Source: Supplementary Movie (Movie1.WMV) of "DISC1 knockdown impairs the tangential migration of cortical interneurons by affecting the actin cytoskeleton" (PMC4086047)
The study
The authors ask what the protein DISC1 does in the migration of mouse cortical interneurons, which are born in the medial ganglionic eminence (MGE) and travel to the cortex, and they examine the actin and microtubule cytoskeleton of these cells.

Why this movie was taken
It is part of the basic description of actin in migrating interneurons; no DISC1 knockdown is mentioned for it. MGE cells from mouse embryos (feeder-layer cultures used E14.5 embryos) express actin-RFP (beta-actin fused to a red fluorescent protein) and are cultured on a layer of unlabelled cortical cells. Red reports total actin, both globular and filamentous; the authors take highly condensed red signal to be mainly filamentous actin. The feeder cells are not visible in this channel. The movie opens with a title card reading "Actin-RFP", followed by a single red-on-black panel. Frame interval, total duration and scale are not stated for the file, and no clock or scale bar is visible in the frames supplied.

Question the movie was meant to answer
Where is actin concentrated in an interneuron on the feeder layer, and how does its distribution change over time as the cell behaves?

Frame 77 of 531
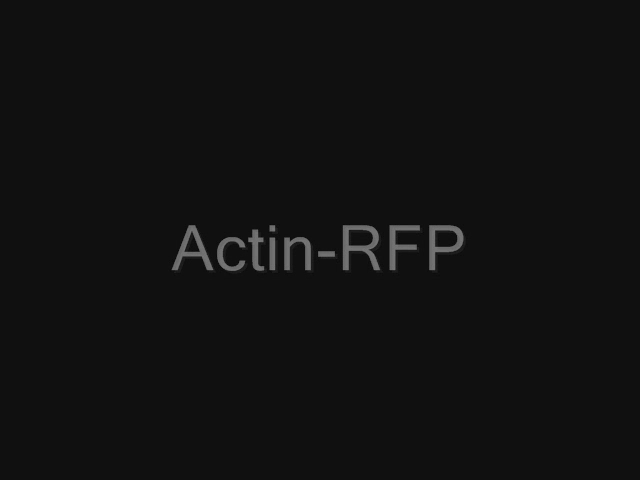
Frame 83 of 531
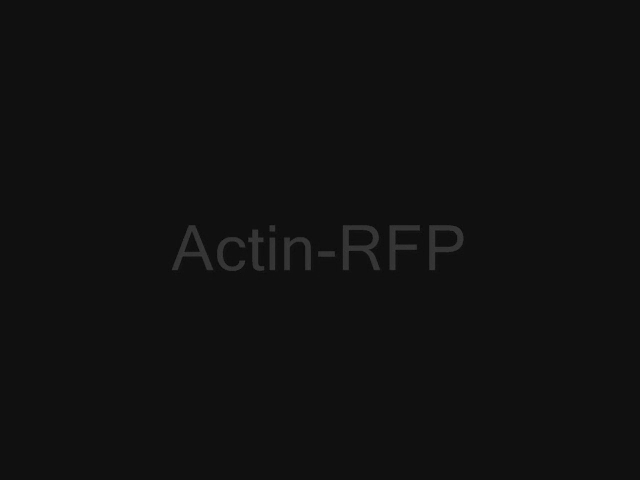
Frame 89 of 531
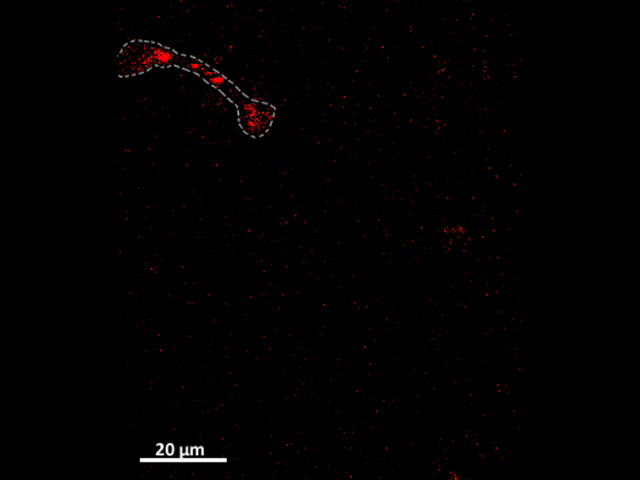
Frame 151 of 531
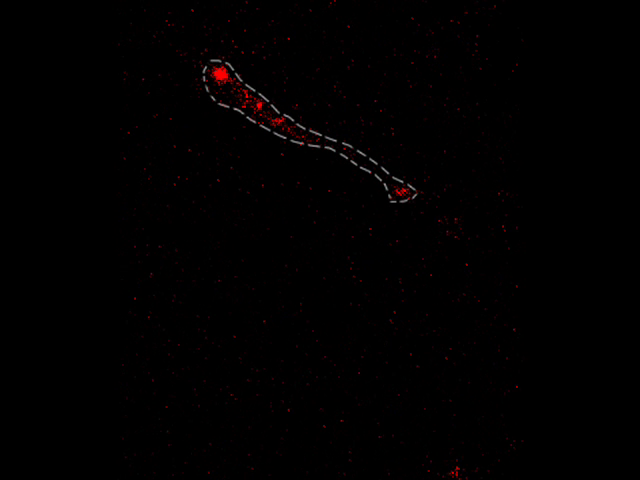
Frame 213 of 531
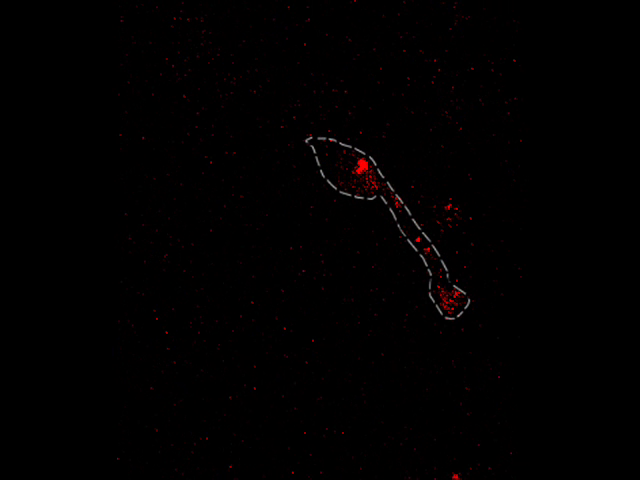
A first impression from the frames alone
Actin foci in the leading process stay nearly fixed to the substrate and become the soma's dense spots as it arrives. Seen: a compact shaft focus at frame 135 has a counterpart within roughly 2-3 µm at frames 151, 163 and 177, by which time the soma surrounds that place. A second focus behind it behaves similarly between frames 149 and 163, and a third ahead between 163 and 191. The dominant spot passes from rear to front foci in order as the cell advances. A similar hand-over occurs later: the spot at the soma front in frame 247 has a near-coincident counterpart at the soma rear in frame 261, and the forward spot of 261 matches the rear spot of 275. Inference: the front-to-back swing of actin may not be one structure shuttling or reassembling. It may be a row of substrate-fixed foci, each strengthening as the soma arrives and left behind as it departs, like rungs the cell pulls past. This goes beyond the notes, which treat shaft patches as anchors but do not link them to later somatic condensations. Established: soma translocation over stationary adhesions is reported in other migrating neurons. Spot identity between sparse images is uncertain.

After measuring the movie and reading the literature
Nerve cell sometimes slides past fixed actin spots
In one migrating mouse interneuron, dense actin spots stayed in place for about a third of the recording while the cell body moved over them, but in most of its fast steps the spots moved forward too, so this is not a general rule.

Limits first. This is one cell, filmed once and shown twice in the file. No adhesion marker, photoconversion or second cell is available, so what holds the spots, and whether the same actin persists, is untested. As a general rule the first reader's idea fails: the actin pattern is clearly fixed in only 2 of 10 fast soma steps, while six fit movement with the soma better; one is intermediate and one a tie.

As a migrating interneuron moves, dense actin in its body swings from front to back. The reader proposed that the spots are rungs fixed to the substrate that the body passes over. I plotted actin along the curved path in substrate coordinates and took soma position from the authors' outline. Debris shows no steady drift.

In the reader's frames the effect is there. While the soma advances about 32 µm, foci recur in the same place 62-70% of the time against 45-48% by chance. Matching is better in the substrate frame than in the cell frame at all four lags. Allowing for having picked the best window leaves p = 0.002 in nine of nine settings, though these nulls do not fully keep the dependence between images. Two later jumps show it directly: the soma moves 7.5-7.9 µm, the dominant spot less than 2 µm, changing from soma front or middle to rear.

Elsewhere it is absent. Early and late stretches are at chance. The pattern creeps forward about 2 µm per image on average. Dense soma spots are not preceded by a shaft focus at the same place over the whole movie (best p = 0.074). Inside the window 4 of 12 such tests fall below 0.05 without correction, and the longest lag is below chance. Synthetic fully fixed foci were detected in 12 of 12 whole-movie runs.

The best reading is mixed: spots sometimes hold position, or re-form in place, as the body passes, and sometimes travel. Whether foci brighten on arrival could not be judged, because the display is saturated.

The paper already says that spots go from the base of the leading process to the cell rear, and Figure 4C shows early timepoints of this cell. Figures 3, 5 and 9 add no live actin. Granule neurons are known to slide past adhesion plaques (PMC4289176); other neurons show forward actin flow. What is left as new is a substrate-frame view of actin foci in part of one interneuron's movie: a weak new case of a known behaviour.

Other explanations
1. Chance matching among crowded foci (median spacing 4.6 µm). For: chance is 40-50% at 1.5 µm and about 65% at 2.5 µm, so the reader's '2-3 µm' is weak evidence; most of the movie outside the window is at chance. Against: the window survives selection correction and a shuffle null. 8%.
2. General row of fixed rungs that the soma always passes. For: window, two jumps, some precursor tests within the window. Against: only 2 of 10 fast steps, early and late stretches at chance, whole-movie precursor null. Synthetic fully fixed foci were detected in 12 of 12 whole-movie runs and half-fixed in 10 of 12; power was not simulated for the early or late stretches alone. 5%.
3. Forward flow or co-transport with the soma as the whole story. For: forward movement at timepoints 0-4; most fast steps; forward actin flow in other neurons. Against: claimed window and two jumps. 9%; likely part of the mixture.
4. Stage drift or display artefact. Debris shows no steady drift. <3%.
5. Disassembly and reassembly at the same place, rather than lasting foci: not separable here; included within the mixed reading.

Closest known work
PMC4289176 (opened), nearest: cerebellar granule neurons; JAM-C and Cadm3 adhesions begin in the F-actin-rich proximal leading process and 'the soma translocated past adhesion plaques', which coalesce in the trailing process. Same geometry. Differs: adhesion receptors labelled, radial migration on glia. Left as new here: actin foci, not receptors, in an MGE interneuron, in part of one cell's movie.
PMC4086047 (source, opened): same cell; spots go from leading-process base to rear, in words.
PMC7490296 (review, opened): F-actin along the leading process moves forward with the soma in granule and GnRH neurons; opposite expectation.
PMC4245908 (opened): forward cortical actin flow in GnRH neurons.
PMC3062553 (opened): adhesion proteins in the dilation and largely absent from the rear; does not favour adhesions left behind.
PMC10538647 (review, opened): passages read describe rear actomyosin contraction, not fixed shaft foci.

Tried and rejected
Filling the dashed outline as a mask failed; positions discarded, replaced by dash positions along the path. Nearest-neighbour matching alone rejected as biased to zero displacement. My earlier statement that the window might be only a selection effect was tested and did not hold. My earlier count of 3 fixed fast steps was reduced to 2, because step 5-6 is best fitted by an intermediate shift. Fixed runs of 6+ timepoints: 12 against 8 (p = 0.08). Cannot be run here: adhesion marker, photoconversion, faster imaging, second cell, brightening of a focus on arrival (saturated display).

